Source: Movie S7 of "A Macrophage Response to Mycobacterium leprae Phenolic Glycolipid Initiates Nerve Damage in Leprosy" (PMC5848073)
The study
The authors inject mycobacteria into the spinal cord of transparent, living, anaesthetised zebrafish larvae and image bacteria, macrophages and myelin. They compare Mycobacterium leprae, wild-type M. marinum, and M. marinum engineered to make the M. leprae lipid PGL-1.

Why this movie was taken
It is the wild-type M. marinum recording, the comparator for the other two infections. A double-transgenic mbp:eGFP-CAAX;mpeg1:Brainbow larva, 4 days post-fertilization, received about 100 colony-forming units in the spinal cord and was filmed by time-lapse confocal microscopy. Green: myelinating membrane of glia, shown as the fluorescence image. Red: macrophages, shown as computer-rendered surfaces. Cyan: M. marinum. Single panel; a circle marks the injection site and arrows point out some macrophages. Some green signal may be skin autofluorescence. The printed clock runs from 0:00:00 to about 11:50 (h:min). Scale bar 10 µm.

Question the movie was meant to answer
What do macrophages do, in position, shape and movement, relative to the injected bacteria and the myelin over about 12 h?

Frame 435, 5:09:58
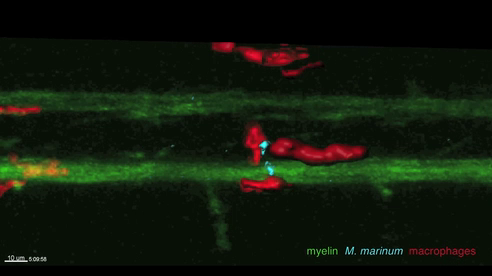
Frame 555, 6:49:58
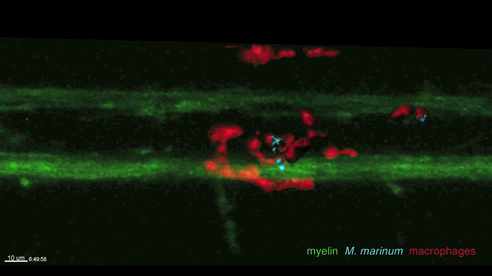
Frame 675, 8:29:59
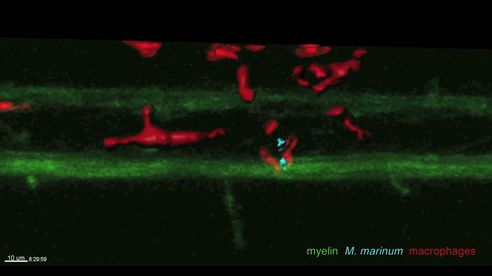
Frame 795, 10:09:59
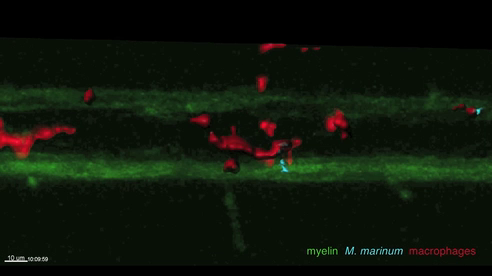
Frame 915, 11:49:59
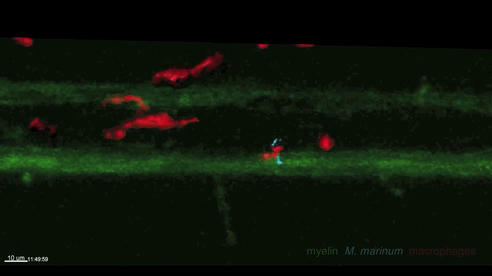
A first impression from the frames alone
A bacterial clump crosses the cord past the injection site in 15 min with no rendered macrophage. Seen: a bacterial group about 85 µm away at 9:45 passes the site by 9:55 and lies about 60 µm beyond it at 10:00, as compact fragments with no macrophage surface around them. If it is one group, it averages about 9 µm/min, faster than most rendered macrophages here. Known: M. marinum does not swim. Inference: a fast unlabelled phagocyte such as a neutrophil, or fluid drift, carries bacteria past resting macrophages without handing them over. This would be a dispersal route invisible to the mpeg1 reporter. Five-minute sampling leaves open that two different groups were seen.

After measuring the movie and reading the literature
Fast-moving bacteria probably ride an undrawn macrophage
In one infected fish, one clump of bacteria travelled about 140 µm along the spinal cord in 15 minutes with no macrophage drawn around it, but in a companion movie drawn macrophages vanish and reappear around bacteria, so a carrier missed by the computer rendering is the likeliest, though unproven, reason.

The tests that would settle the cause, the raw macrophage channel and a neutrophil marker, are not available in these files. What follows separates the seen movement from its inferred carrier.

Seen: in one event, M. marinum bacteria occupy four successive positions between the myelin tracts from 9:45 to 10:00, moving about 143 µm in 15 minutes (about 9.5 µm/min). Even steps, and a fragment leading by the same 15 µm in the first two time points, make a single group likely. The injection-site bacteria stay still, so the image did not drift. No drawn macrophage encloses the clump at any of the four time points, though drawn cells come within about 3 µm at two.

Does the missing surface mean a missing macrophage? In the M. leprae movie, one tract region shows four episodes in which bacteria on a drawn macrophage become bare and are then on one again: 11 of 32 time points, with no red in the region in any of the 11. In the clearest, bacteria leave a drawn cell's outline, appear as two bare pieces about 37 µm on, and one time point later two pieces lie inside one drawn cell. A missing surface is thus weak evidence for a missing macrophage. The PGL-1 movie showed no such moving clump.

One result goes against this reading. During consecutive bare time points in the M. leprae movie bacteria never moved more than 8 µm per step (7 of 7), whereas this clump moved 42-57 µm per step three times. The longer bare episodes may be bacteria set down and picked up again. So dropout through a whole fast transit has not been shown.

Speed does not decide. The paper's mean is about 1 µm/min, but its Figure 5C shows one infected, drawn macrophage moving its bacteria past the site at about 13 µm/min. The reporter is known to fade in M. marinum-infected cells, over days.

A neutrophil or silent macrophage remains possible (about 25%); the paper saw no neutrophil recruitment, but elsewhere and earlier in life. Drift is about 10%: free specks mostly stayed put early on, but too few remained at 9:45 to test it, and published canal flow, from younger embryos, is far faster.

I favour, at about 60% and by inference, a macrophage lost by the rendering. The nearest known result is the source's own: infected macrophages carry bacteria along the cord. What is left is one transit with an undrawn carrier. A route invisible to the reporter is not established.

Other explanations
Unlabelled phagocyte, a neutrophil or a transgene-silent macrophage: about 25%. For: 4 of 4 fast time points bare, cell-like speed. Against: the paper found no neutrophil recruitment by M. marinum or M. leprae (Figure 1C), but in hindbrain at 2 dpf, 4 h after injection. No neutrophil marker here.
Fluid drift of free bacteria, e.g. central canal: about 10%. For: the path lies between the tracts; the fast bare run has no match in S6. Against: free specks in the first roughly 2 h mostly stay put (61-88% within 5 px at the next time point, chance 5-14%, best shift about 0); path height varies 16 px, about 7 µm; published canal flow is about 4.8 µm/s at 30 hpf, some 30 times faster. Weak: specks were not known to be in the canal, persistence falls to 25-73% after about 3.5 h as specks become few, the canal is about 9 µm wide at 30 hpf, so a 7 µm wander is not decisive, and drift at 9:45 could not be tested.
Two or more unrelated groups: about 5%. Against: even steps and the leading fragment.
Whole-image drift, splice or repeated frames: excluded.

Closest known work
PMC5848073 (source, opened) is the nearest: infected macrophages carry bacteria along the cord and past the injection site (Figure 5C). Left as new: only that the carrier is not drawn during one fast transit.
PMC4596833 (opened, passages): mpeg1 transgene signal fades in M. marinum-infected macrophages, often to undetectable. Differs in time scale (from 3 days).
PMC6989091 (opened, passages): central canal flow about 4.8 µm/s both ways at 30 hpf; bears on drift.
PMC9890051 (opened, passages): macrophage and neutrophil migration to M. marinum in the tail fin; no cord transport in passages read.
PMC12862661 (abstract only): elsewhere in the body mycobacteria disseminate within phagocytes; extracellular ones reach brain microvessels.

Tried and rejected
Red halo around the clump: none, but weak because red is a drawn surface. Automatic macrophage speed by nearest surface: median 2.7, 90th percentile 11.9 µm/min over 661 links, but surfaces split and merge, so it is not used as evidence. The on-bare-on count run on the main movie off-site from frame 480 gave 15 on, 7 bare and one strict bracket; that one (frame 785 next to 779 and 791) depends on a 5 µm cut-off and on joining the traveller to the right-edge clump by a 335 px jump, so it is rejected. Return of the clump to the right edge by 10:05 would need about 30 µm/min, so a different clump is likelier. Bulk drift: see rivals. Searches for neutrophil transport of mycobacteria in the cord found no match.

